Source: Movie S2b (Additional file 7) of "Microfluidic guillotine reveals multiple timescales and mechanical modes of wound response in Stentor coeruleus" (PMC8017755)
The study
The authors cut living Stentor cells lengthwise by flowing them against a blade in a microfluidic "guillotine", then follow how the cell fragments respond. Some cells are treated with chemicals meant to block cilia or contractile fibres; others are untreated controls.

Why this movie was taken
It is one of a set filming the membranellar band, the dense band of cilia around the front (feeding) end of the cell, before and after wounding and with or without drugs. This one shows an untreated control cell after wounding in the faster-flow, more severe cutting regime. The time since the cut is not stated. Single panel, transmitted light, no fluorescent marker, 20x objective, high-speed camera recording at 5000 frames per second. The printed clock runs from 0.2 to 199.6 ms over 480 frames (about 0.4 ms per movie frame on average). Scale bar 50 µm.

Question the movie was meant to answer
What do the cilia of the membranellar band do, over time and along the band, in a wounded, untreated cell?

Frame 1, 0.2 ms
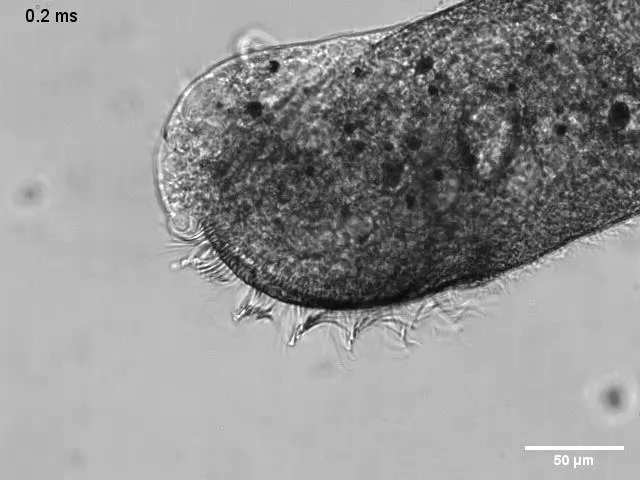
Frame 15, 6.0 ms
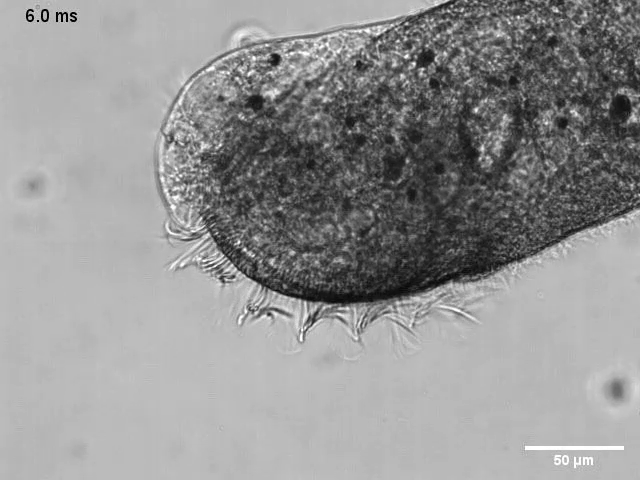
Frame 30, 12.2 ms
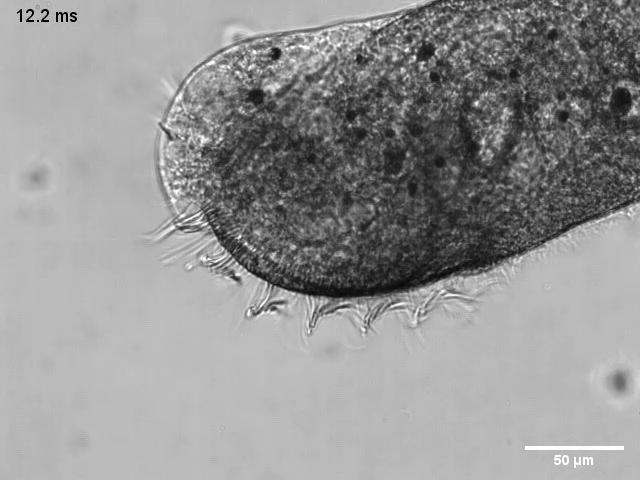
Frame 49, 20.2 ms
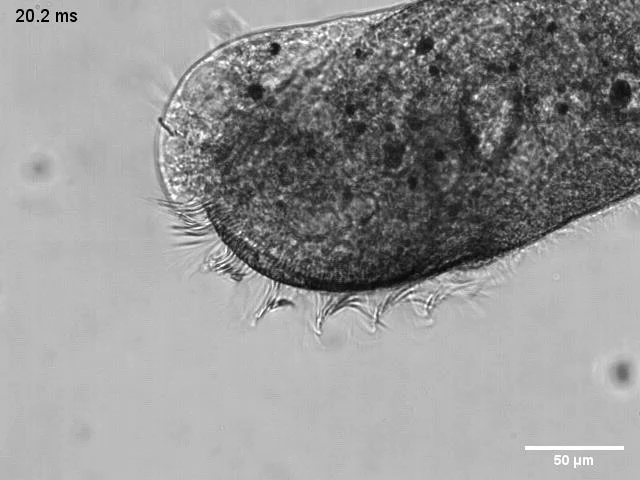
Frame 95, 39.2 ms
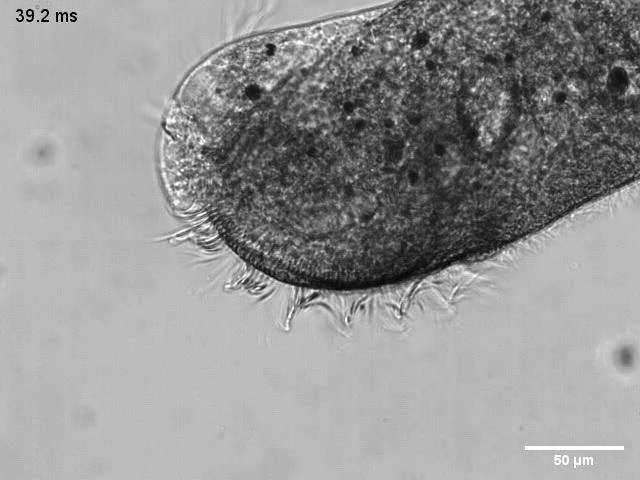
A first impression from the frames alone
A front-edge ciliary bundle repeats about every 100 ms, near twice the band period, with a long rest between strokes. Seen: the rod unfolds from about 75 ms, projects well beyond the margin with a hooked tip near 87-91 ms and returns by about 98 ms. It then rests and repeats the sequence from about 175 ms to the end. New support comes from the start of the movie: at 0-12 ms the bundle swings inward and settles into the same hooked rest form, like the end of an earlier stroke. That would make three stroke endings roughly 100 ms apart. The membranelle row repeats every 51-55 ms throughout. Inference: this could be a unit answering every second band cycle (2:1 locking), a separate slow ciliary type with a refractory pause, or a unit damaged by cutting. The rod stays visible while resting, so it did not simply leave focus for a whole cycle.

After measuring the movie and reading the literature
Lone cilia bundle beats half as often
In one cut Stentor cell, a single long bundle of cilia on the clear front edge strokes about every 102 ms while the main row of feeding cilia strokes every 51 ms; blurred neighbours on the same edge also miss the row's rhythm but not at half speed, so locking to every second beat is possible but not shown.

One bundle in one cut cell was followed through two unfoldings and two complete stroke endings. Three limits come first. The bundle's autocorrelation alone does not beat a shuffle (p=0.095). Locking needs many cycles and cannot be tested in 200 ms. Nothing here identifies the bundle's basal origin or ties its rhythm to the wound.

What is seen is clear. After correcting the cell's 12-degree rotation, the bundle keeps one base on the clear front edge. It lies folded, unfolds at about 75 ms, reaches about 27 um, sweeps back by 101-104 ms, and stays folded until about 173 ms, when it restarts. The unfolding repeats after 102.2-102.4 ms and the ending after 100.4 ms. The best 16 ms sequence match, r=0.68 at 102.0 ms, exceeds the largest time-reversed match, 0.56. There is no signal at 51 ms (0.00), while the row repeats at 51.2 ms and passes its shuffle in 2 of 2 sectors. The observation is confirmed, except that its third ending is cut off.

Is it locked to every second beat? The phase against front membranelles holds within 2 ms over two cycles, so locking is not excluded. Slow drift is not excluded either. Neighbouring blurred bundles give context: 0 of 7 sectors prefer the row's period or its double. In 5 of 7, about three separate groups, shape sequences repeat at 71-132 ms above the time-reversed level; 2 of 7 do not clearly exceed it. In the stricter shuffle only one neighbour sector passes. Thus the edge seems not to follow the row, but the neighbours do not share the bundle's 102 ms. I favour separately timed large bundles on the clear edge over locking, at about even odds overall.

Other movies do little to settle it. None of three shows a half-rate margin bundle, but none shows this edge in profile, and the only other wounded band movie that beats is drug treated.

The source paper's Fig. 4 and text measure only a curve along the band, and its supplement has no beating analysis. It does say the cut always breaks the band. Wan et al. (PMC7017328, opened) say that a single band frequency requires physical continuity and that body cilia beat intermittently. Separately timed oral or frontal cilia would therefore be a new case of known behaviour; a true 2:1 response would be new, at about 15%. Several seconds of recording, with an unwounded front edge for comparison, would decide.

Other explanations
2:1 locking to the row (about 20%). Direct phase test: unfolding follows the front-membranelle template by 14.0 then 12.0 ms; the ending precedes it by 10.8 then 12.8 ms. For: phase holds within 2 ms of a 102 ms cycle, ratio near 2. Against: 2 cycles only; both pairs shift by 2 ms in the same direction, though one front match is weak (113.4 ms, r=0.26) so this is within error; 0 of 7 neighbour sectors prefer twice the row's period. Neither locking nor slow drift is excluded.
Frontal field or body cilia with naturally intermittent beating (about 22%). For: Wan 2020 reports intermittent body cilia; one body-cilia region in MOESM13 has a weak 100 ms peak, r=0.31. Against: ~27 um reach and a thick rod; body cilia are described there as short. Frontal cilia were not measured.
Single damaged unit (about 5%). For: cell was cut. Against: stroke is complete and repeats; neighbours also miss the row's rhythm.
Missed out-of-focus stroke or artefact (under 3%). Against: rod seen folded in the rests sampled, same base after alignment, no duplicate frames.

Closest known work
PMC7017328 (Wan et al. 2020; opened) is nearest: same species and autocorrelation approach; control 16.1 Hz, late regenerating 20.8 Hz; oral cilia only locally coordinated until the band is complete; single band frequency requires physical continuity; severing basal fibres stops or alters waves; body cilia intermittent. Same: common timing is not guaranteed off an intact band. Differs: sucrose-shock regeneration, no single slow bundle beside a running row, no period ratio. What is left as new: one bundle in one wounded cell timed at 102 ms beside a 51 ms row.
PMC8017755 (source; opened): band frequency only.
Sleigh 1956, 1957 (J Exp Biol; Stentor peristomial cilia, frequency) are cited by Wan but were not available to read; they may hold a direct precedent.
Searches gave nothing closer; those hits were seen as titles and openings only.

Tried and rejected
Translation-only registration failed because the cell rotates; first rigid attempt errored; a check used. Box autocorrelation of the bundle: r=0.09 at 102 ms. Pixel period maps often chose harmonics or drifting background and are not used. Row tip at 158 deg preferring 102.8 ms looked like period doubling but failed the shuffle (p=0.34), and its strokes recur at about 49-53 ms. The retraction template (96-106 ms) found no partner (best others r=0.14): the movie ends before the next, and its earlier counterpart begins before the file. Sectors 170-188 deg gave slow peaks (85-115 ms) at near-background signal and are discarded. MOESM15 drifted.

